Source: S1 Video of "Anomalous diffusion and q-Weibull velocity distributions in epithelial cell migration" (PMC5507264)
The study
The authors plate epithelial cells sparsely at different starting densities on rigid flat surfaces, with no externally applied chemical gradient, film them by time-lapse microscopy, and analyse their tracks, speeds, directions and spatial correlations. The lines are MDCK (non-tumour dog kidney epithelium) and B16F10 (mouse melanoma).

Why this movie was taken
It shows MDCK cells in a large field of view, used to look at many cells at once. No fluorescent marker or treatment is described; the image is grey transmitted light, apparently phase contrast. It is one panel, stitched from 30 fields taken with a 20x objective on a Nikon BioStation, in a glass-bottom dish; faint tile edges and black side bars are not biological. The stated field is about 2511 x 1557 µm, so roughly 2.3 µm per pixel here if shown whole. Methods give 5 min between images for 12 h; the movie has no clock and repeats frames. Density is not stated for this file; probably the higher one, 11,900 cells per cm2.

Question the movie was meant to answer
How do MDCK cells plated as scattered cells move on a rigid surface, and is there any coordination between their movements?

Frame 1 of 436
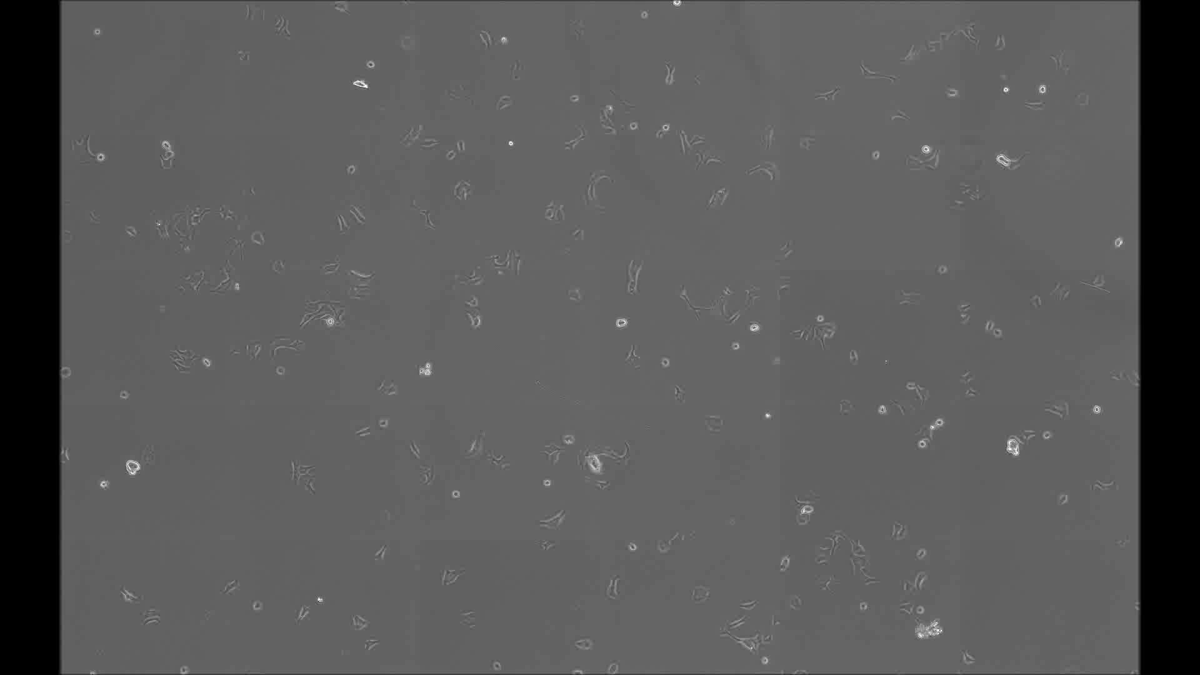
These MDCK cells are kidney epithelial cells caught between solitary and collective life, scattered on rigid glass as singles, pairs and small loose groups with wide bare gaps. In other work, such cells crawl by pushing out Rac- and actin-driven lamellipodia, gripping the substrate through integrin adhesions and retracting the rear by myosin contraction. When two meet, E-cadherin junctions can hold them together and couple their movements, which eventually builds an epithelial sheet. With no chemical gradient applied, any shared direction would have to come from the cells themselves, through contact, secreted factors or possibly pulling on a shared substrate, although rigid glass should transmit little strain. The experiment asks whether their paths are independent or coordinated.

At the start, many cells are already attached and spread: they are so thin that phase contrast shows mainly their edges, as paired or curved lines, and several are elongated, suggesting a polarised axis. Others are compact and bright-rimmed, so they are rounded and thick; they may be still spreading, in mitosis or dying, and one frame cannot separate these. A few brighter, irregular clumps are probably aggregated or dead cells. Neighbours in the loose groups lie close enough to touch, but no sheet exists, and movement cannot yet be judged.

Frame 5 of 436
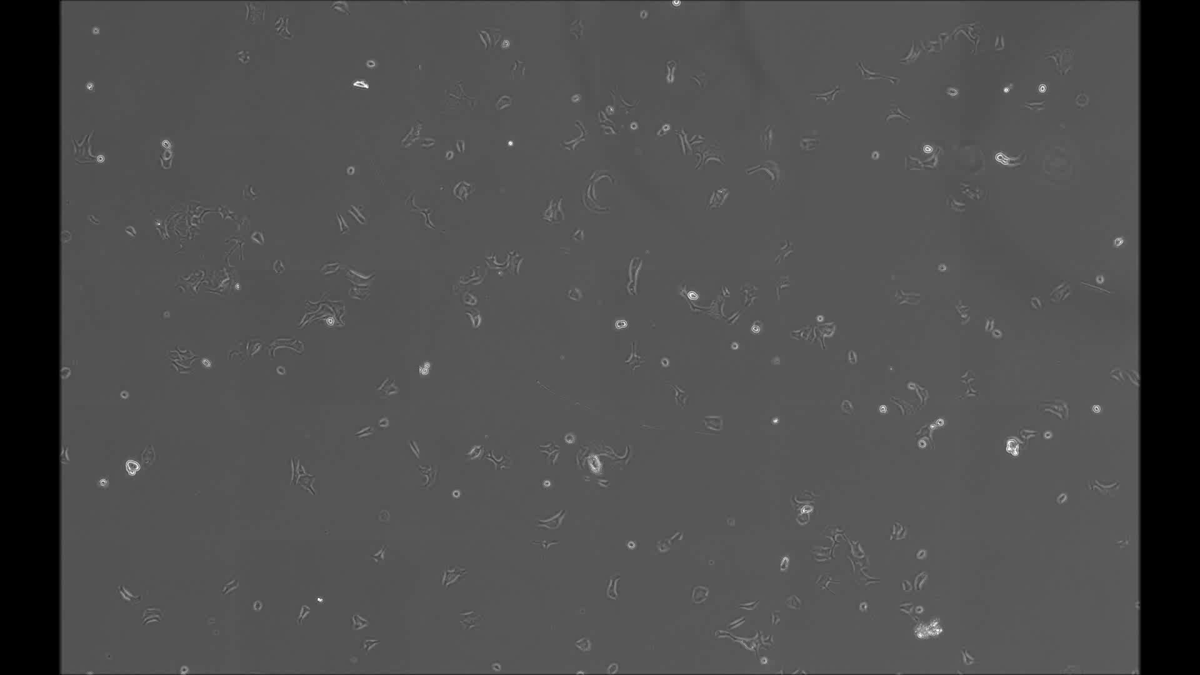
The spread cells are remodelling their edges faster than they travel. Most can be matched to their earlier positions, yet many have new outlines: some flat cells have broadened or lengthened, and others have become more compact. This fits cycles of lamellipodial protrusion and rear or side retraction, though the actin and adhesions cannot be seen. In the loose arc-shaped group, neighbours shift and stretch but stay close together, and one nearby pair now reaches closer. Contact is plausible, but E-cadherin junctions are not shown.

At least one flat cell has rounded up in place, beside the thin straight fibre. It has probably loosened its adhesions and built cortical tension, as in mitotic entry, but detachment or death is still possible until daughters or respreading appear. A second sphere now sits against the end of a small central chain, but the flat arm of the cell there is still in place, so this sphere may have settled from the medium or come from an overlapping cell. Most of the already rounded cells have barely moved, so motility differs between cells. No common direction is evident over this short interval.

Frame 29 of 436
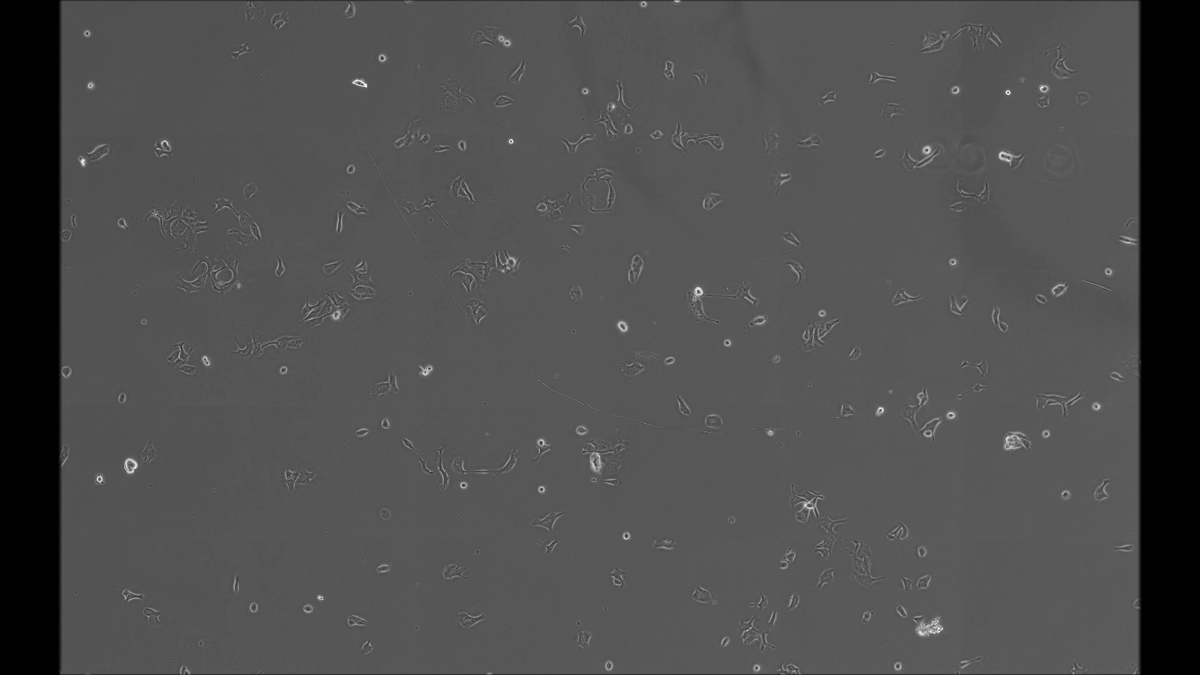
The MDCK cells keep remodelling and, with more time, change neighbours, but neighbourhood matters more than any field-wide direction. Two cell bodies that began side by side move apart yet stay joined by a long, straight strand. This is probably a tether drawn out as opposing protrusions pull against a lasting adhesion; one very stretched cell is also possible, and neither junctions nor tension are visible. A large crescent, probably two or more cells, extends curved arms and closes into a ring about 80 µm across. The smooth centre of the ring is probably bare substrate, with flat, textured cell bodies around its rim. The loose arc-shaped group rearranges internally without dispersing.

Some clumps contain living cells, which qualifies my "aggregated or dead" reading: one now sends out several arms around its bright centre and another flattens, while the large lower-right clump hardly changes. The sphere at the end of the central chain remains bright without resolved daughters, so division is unconfirmed. Local contact is evident; coordinated travel is not yet.

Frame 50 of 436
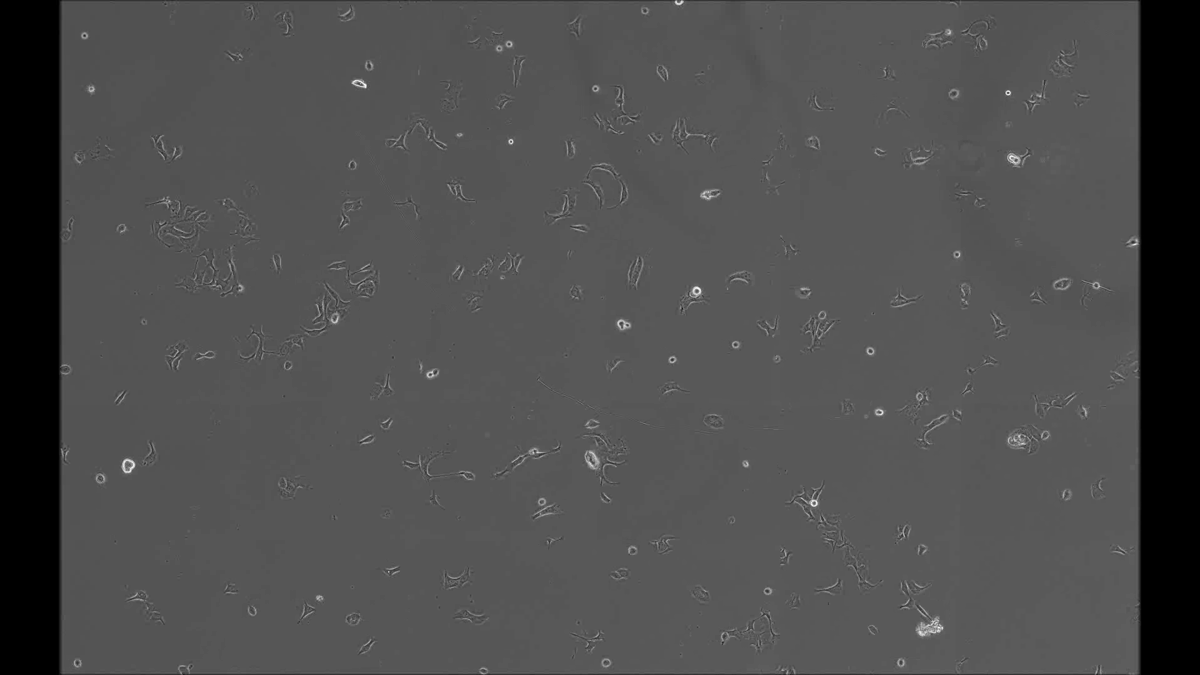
The MDCK cells make and break contacts at about the same rate, so contacts are still temporary and shape mainly local behaviour. The long strand no longer joins the separated pair: it thins and parts by mid-interval. The right cell lines up end to end with a neighbour. On the left, a sphere lying against the strand respreads where the strand joins the other cell, and is then held by a new long strand to the group on that side. One tether is thus replaced by another, as expected if adhesion holds while bodies pull apart. The central chain also loses its link: its far cell frees itself and spreads into a crescent, while the rounded cell stays bright without clear daughters. Elsewhere, cells below the many-armed clump close their gaps into a longer chain.

Cell shape cycles unevenly. One crescent cell lengthens gradually, then shortens abruptly into a compact body, as expected when adhesions release under myosin tension, though neither was imaged. The ring opens into a wide arch and a separate crescent, so at least two cells had formed it. A rounded cell sitting against a flat neighbour loses its brightness, probably by respreading. No common direction emerges.

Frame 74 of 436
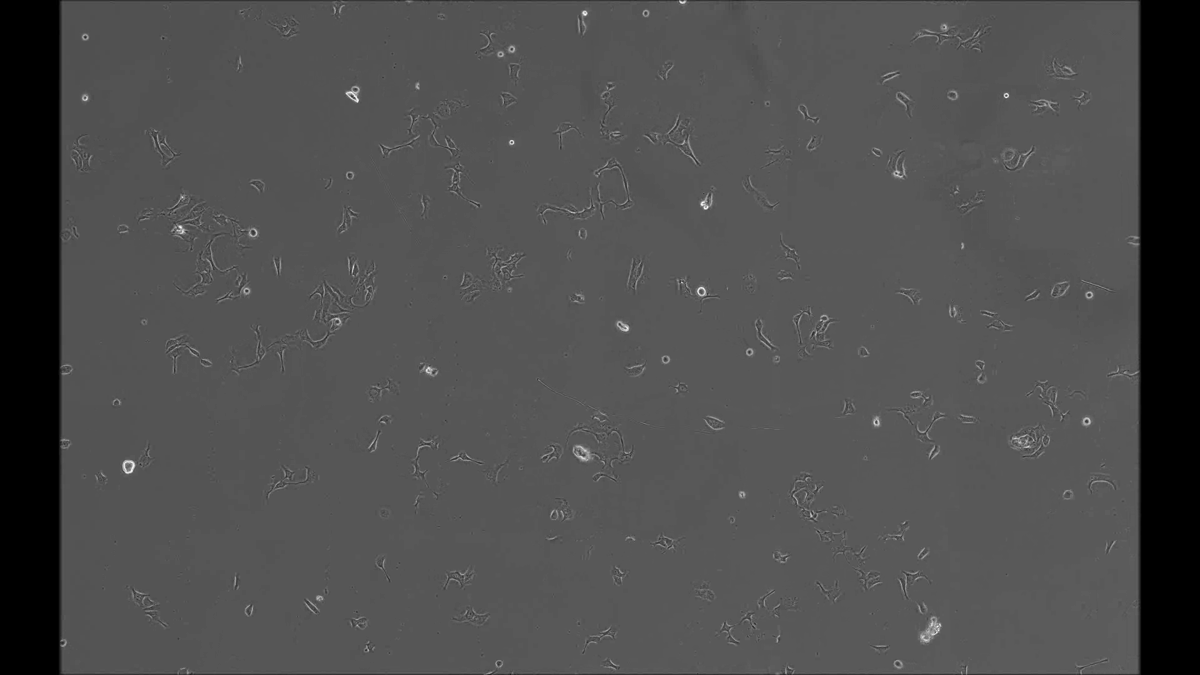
Contacts now begin to outlast single shape cycles, so small groups grow by capturing neighbours. The arched cell meets the loose cells beside it early in the interval. The join holds while the group lengthens into a bent chain, as expected if E-cadherin adhesion resists cells pulling apart. Nearby, scattered cells gather into a compact cluster, and an arch-shaped group gains a tail. This tempers my "about the same rate" reading, although breaks continue: an elongated central string disperses after one cell contracts.

Other groups spread outward. One tight group opens into a broad arc, probably because protrusions form on free edges and are suppressed at contacts. The bright cell at the top of the longer chain dims without resolved daughters, consistent with flattening. The other rounded cell stays bright; if the movie spans the full 12 h, nearly two hours of rounding makes normal mitosis less likely. Coordination remains local, with different groups extending in different directions.

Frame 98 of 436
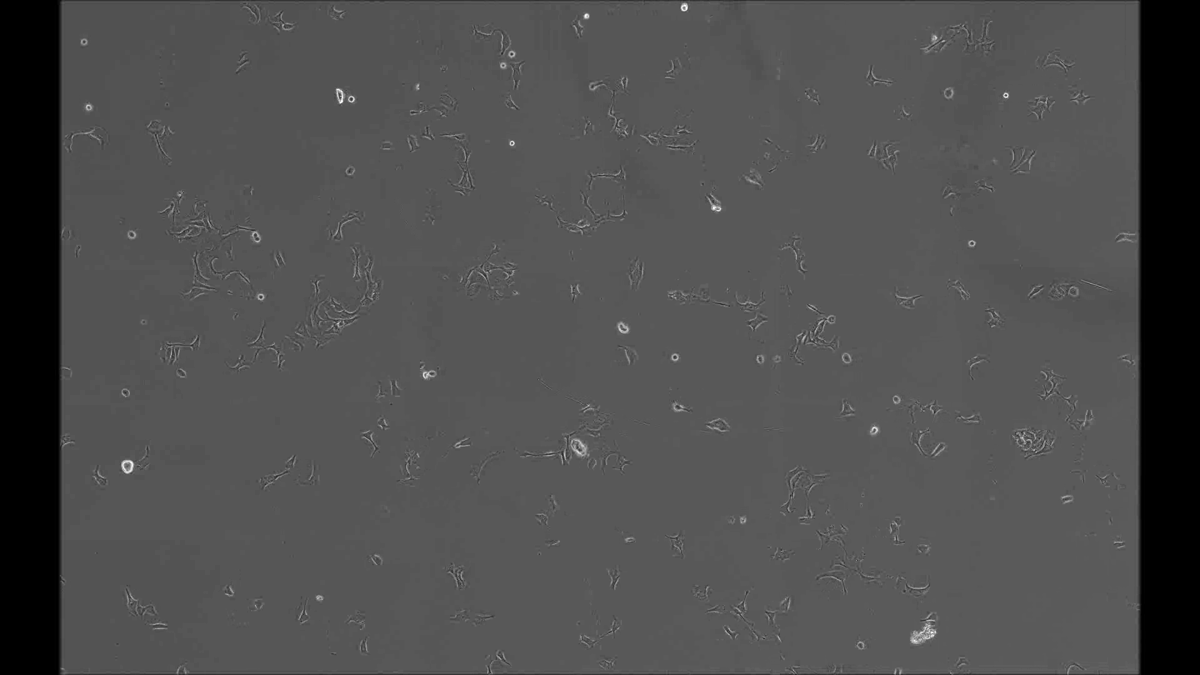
The MDCK groups change shape as units while their cells swap places, so cohesion now outlasts any particular arrangement. The compact cluster absorbs the smaller group beside it early on, then loosens around a gap without scattering, as expected if E-cadherin contacts hold while free edges protrude. The loose arc-shaped group draws into a denser, hooked band of nearly aligned cells, the clearest local alignment so far. The bent chain's arch opens into a broad C, with one very thin side and a loose tail still trailing from it.

Near the right-hand clump, a sphere that rounded from a flat cell in the previous interval becomes a doublet, elongates and flattens against the adjacent group by the end. Rounding lasts about 50 min before the doublet appears. This order fits mitotic rounding, cytokinesis and respreading, and is the best division candidate so far, although chromosomes are not visible.

The sphere at the end of the central chain swells into a wide, dim outline and flattens early in the interval, joining an elongated string. It was therefore alive; slow attachment or prolonged mitosis would fit. Another cell breaks from the upper chain, rounds briefly and respreads. Groups still share no field-wide direction.

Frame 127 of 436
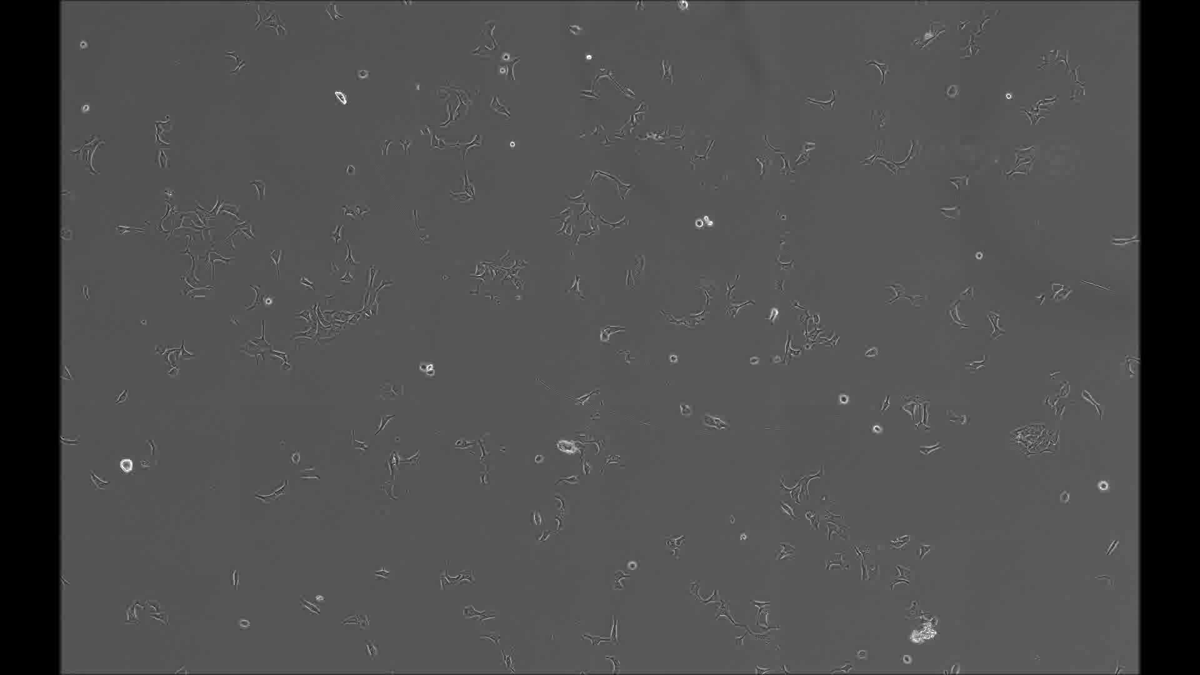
The MDCK groups can transmit pulling along a chain, but single-cell-wide links still cannot hold it. The broad C closes around a bare gap, then opens on one side as its cells gather into a compact cluster on the other, probably because contraction exceeded the strength of the thin side. A short chain reaches the branched group below it, becomes taut and loses the link again. The elongated central string splits early into two crescent groups. The hooked band instead shortens and thickens, so cells with several neighbours seem to stay together better, as expected if E-cadherin contacts share the load.

Rounding now has different outcomes. One long-bright cell dims into a broad, armed outline, while a flat cell below the splitting string rounds quickly and stays bright. Another rounded cell briefly becomes a doublet before dimming, the best candidate for division so far, although separate daughters are not resolved. Groups still share no field-wide direction.

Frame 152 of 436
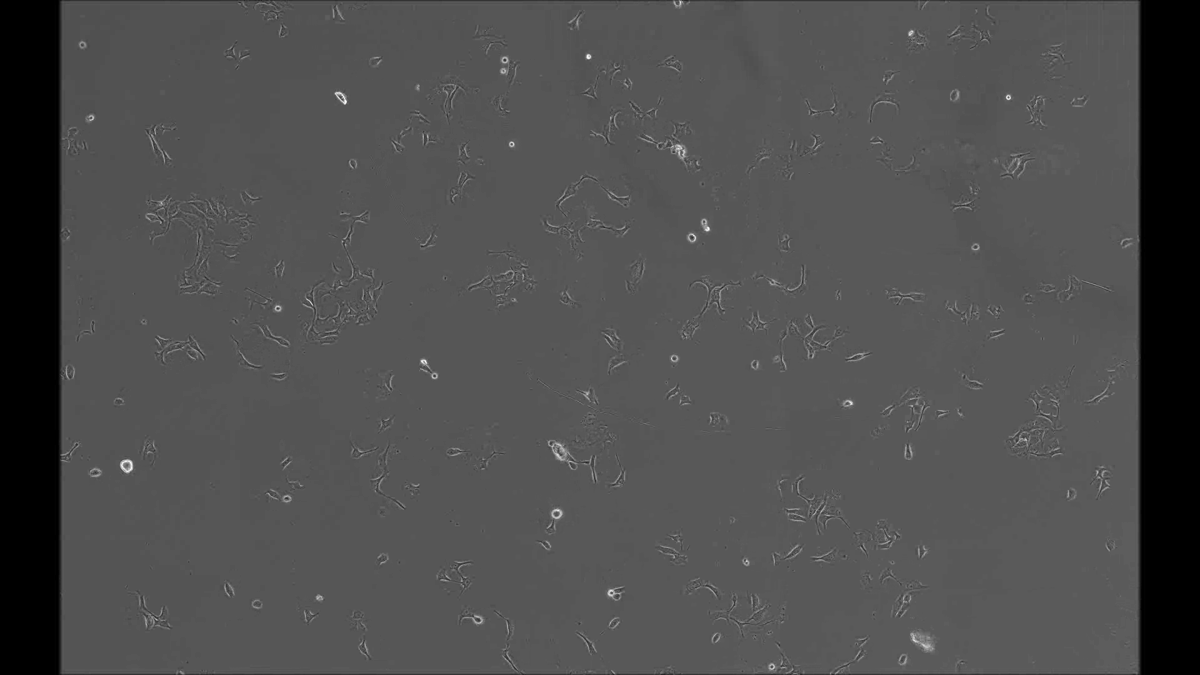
The MDCK groups still remodel reversibly, and one cell gives a complete sequence of probable division. This cell, rounded near the right edge, becomes a close doublet early in the interval, then loses its brightness where two small spread cells now lie, within about 25 min of the doublet appearing. That order fits mitotic rounding, cytokinesis and respreading, although chromosomes and the midbody are not visible. A cell in the upper chain also rounds, stays so for several images, then becomes lumpy; blebbing in late division or early death could both explain this. Below the central clump, flat cells draw together and one rounds into a large sphere against its flat neighbour. A tailed bright cell simply flattens again.

The hooked band curls around a bare gap, and the strand above now reaches it. Elsewhere, the arc and its branched neighbour close gradually into one many-armed group, probably through protrusion, adhesion and shared pulling. The recently compacted C group opens into a broken ring, so compaction was only temporary. Groups still reshape locally without a common direction.

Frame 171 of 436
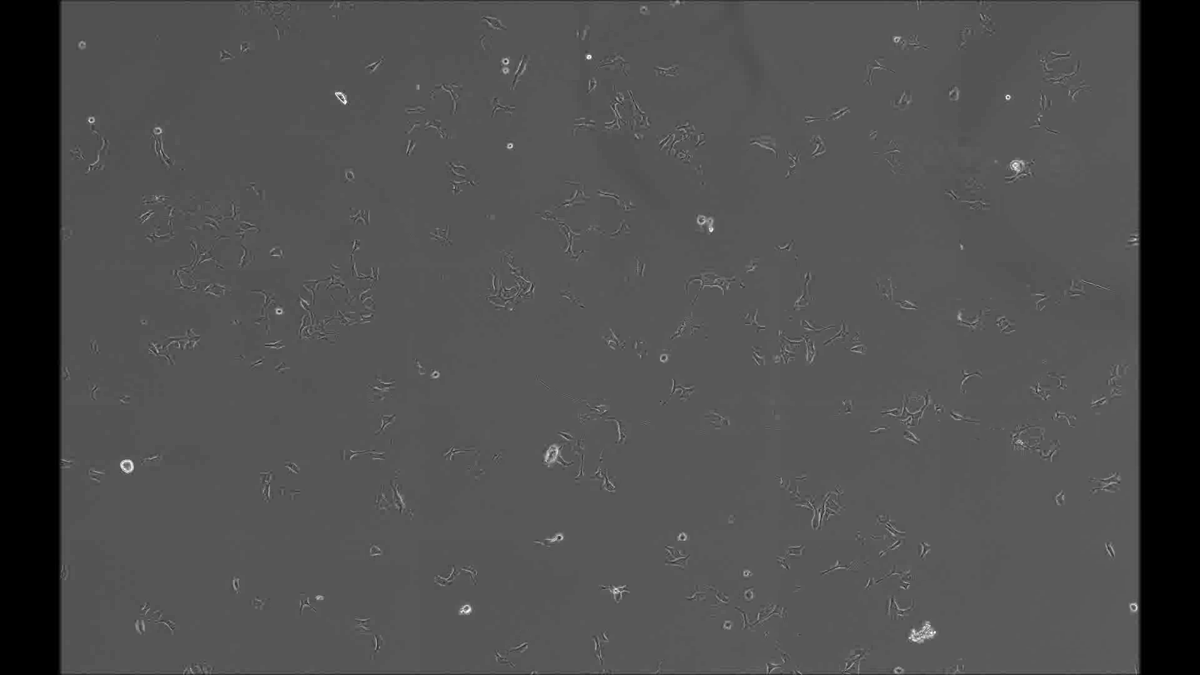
The MDCK groups are being pulled out and drawn in at the same time, so cohesion depends on how many contacts share the load. The branched group separates gradually into an upper bridge and a lower cluster, still joined by a thin strand. This is probably another tether held by lasting adhesion while the two parts pull apart. Its elongated neighbour to the left gathers into a compact cluster by mid-interval and stays so. The broken ring loses one link along its upper arm, then forms another as the parted cells turn toward each other. The broad left group is still a connected network until near the end, when its thin cells become hard to see because the image loses detail, so its apparent pieces are not evidence of scattering.

The lumpy, rounded cell in the upper chain flattens early among several thin outlines, which favours division or reattachment over death. Below the central clump, the large rounded cell shifts against its flat neighbour, turns lumpy and briefly two-lobed, then shrinks into a tailed body; division is possible, but blebbing is not excluded. At upper right, one of two flat cells rounds within about 5 min into a bright, lobed body. Groups still share no direction.

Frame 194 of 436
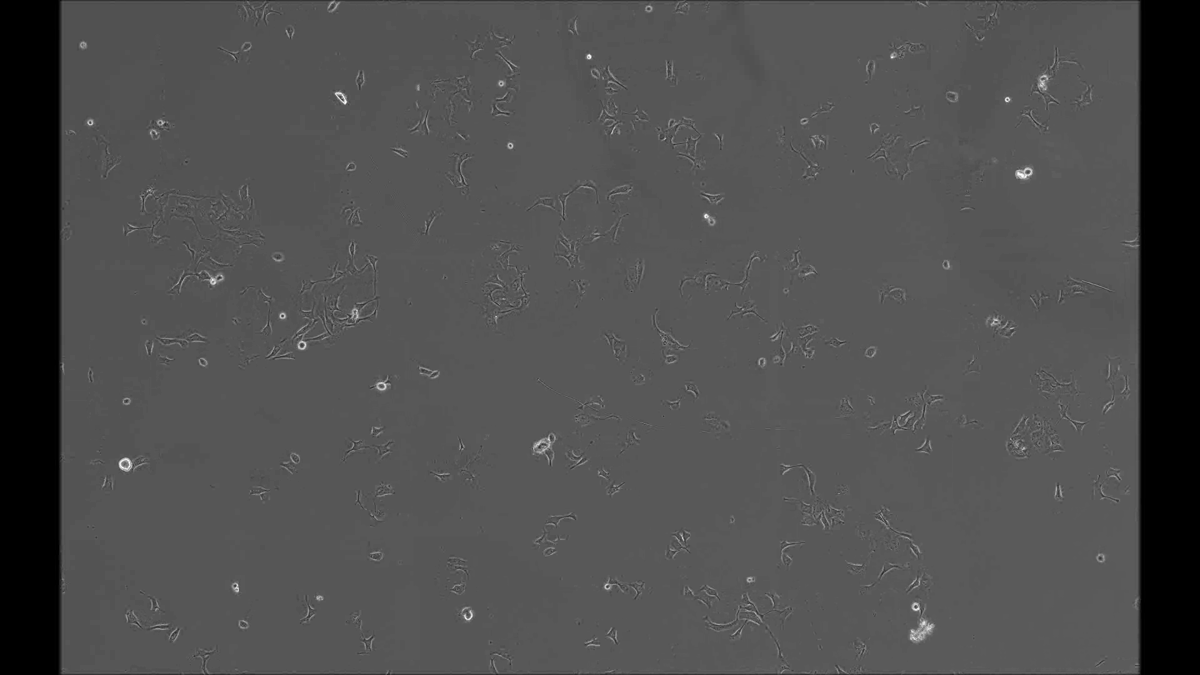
The MDCK groups on the left keep a thin network around bare gaps while weak links elsewhere still fail. Its cells become easier to follow as image detail recovers, so the continuous band along its top need not be newly built. The ring below gains a long arm, probably through protrusion into open space followed by E-cadherin capture of neighbours. By contrast, the strand below the upper bridge disappears early, so that tether did not last, while the bridge joins a nearby elongated cell at its other end and becomes a hooked chain.

Division candidates increase. Right of centre, a cell beside a small flat group rounds up, becomes a doublet by mid-interval, then flattens beside its neighbours, the order expected for mitosis and respreading. Two others stop short of that: one beside a flat neighbour on the right changes from a crescent to a compact sphere and becomes lobed late, and one below the left network follows a similar course. At upper right, the second flat cell also rounds and joins the lobed body in one bright mass. A rounded cell beside a small bright pair instead flattens and moves away, showing reattachment. No common direction appears.

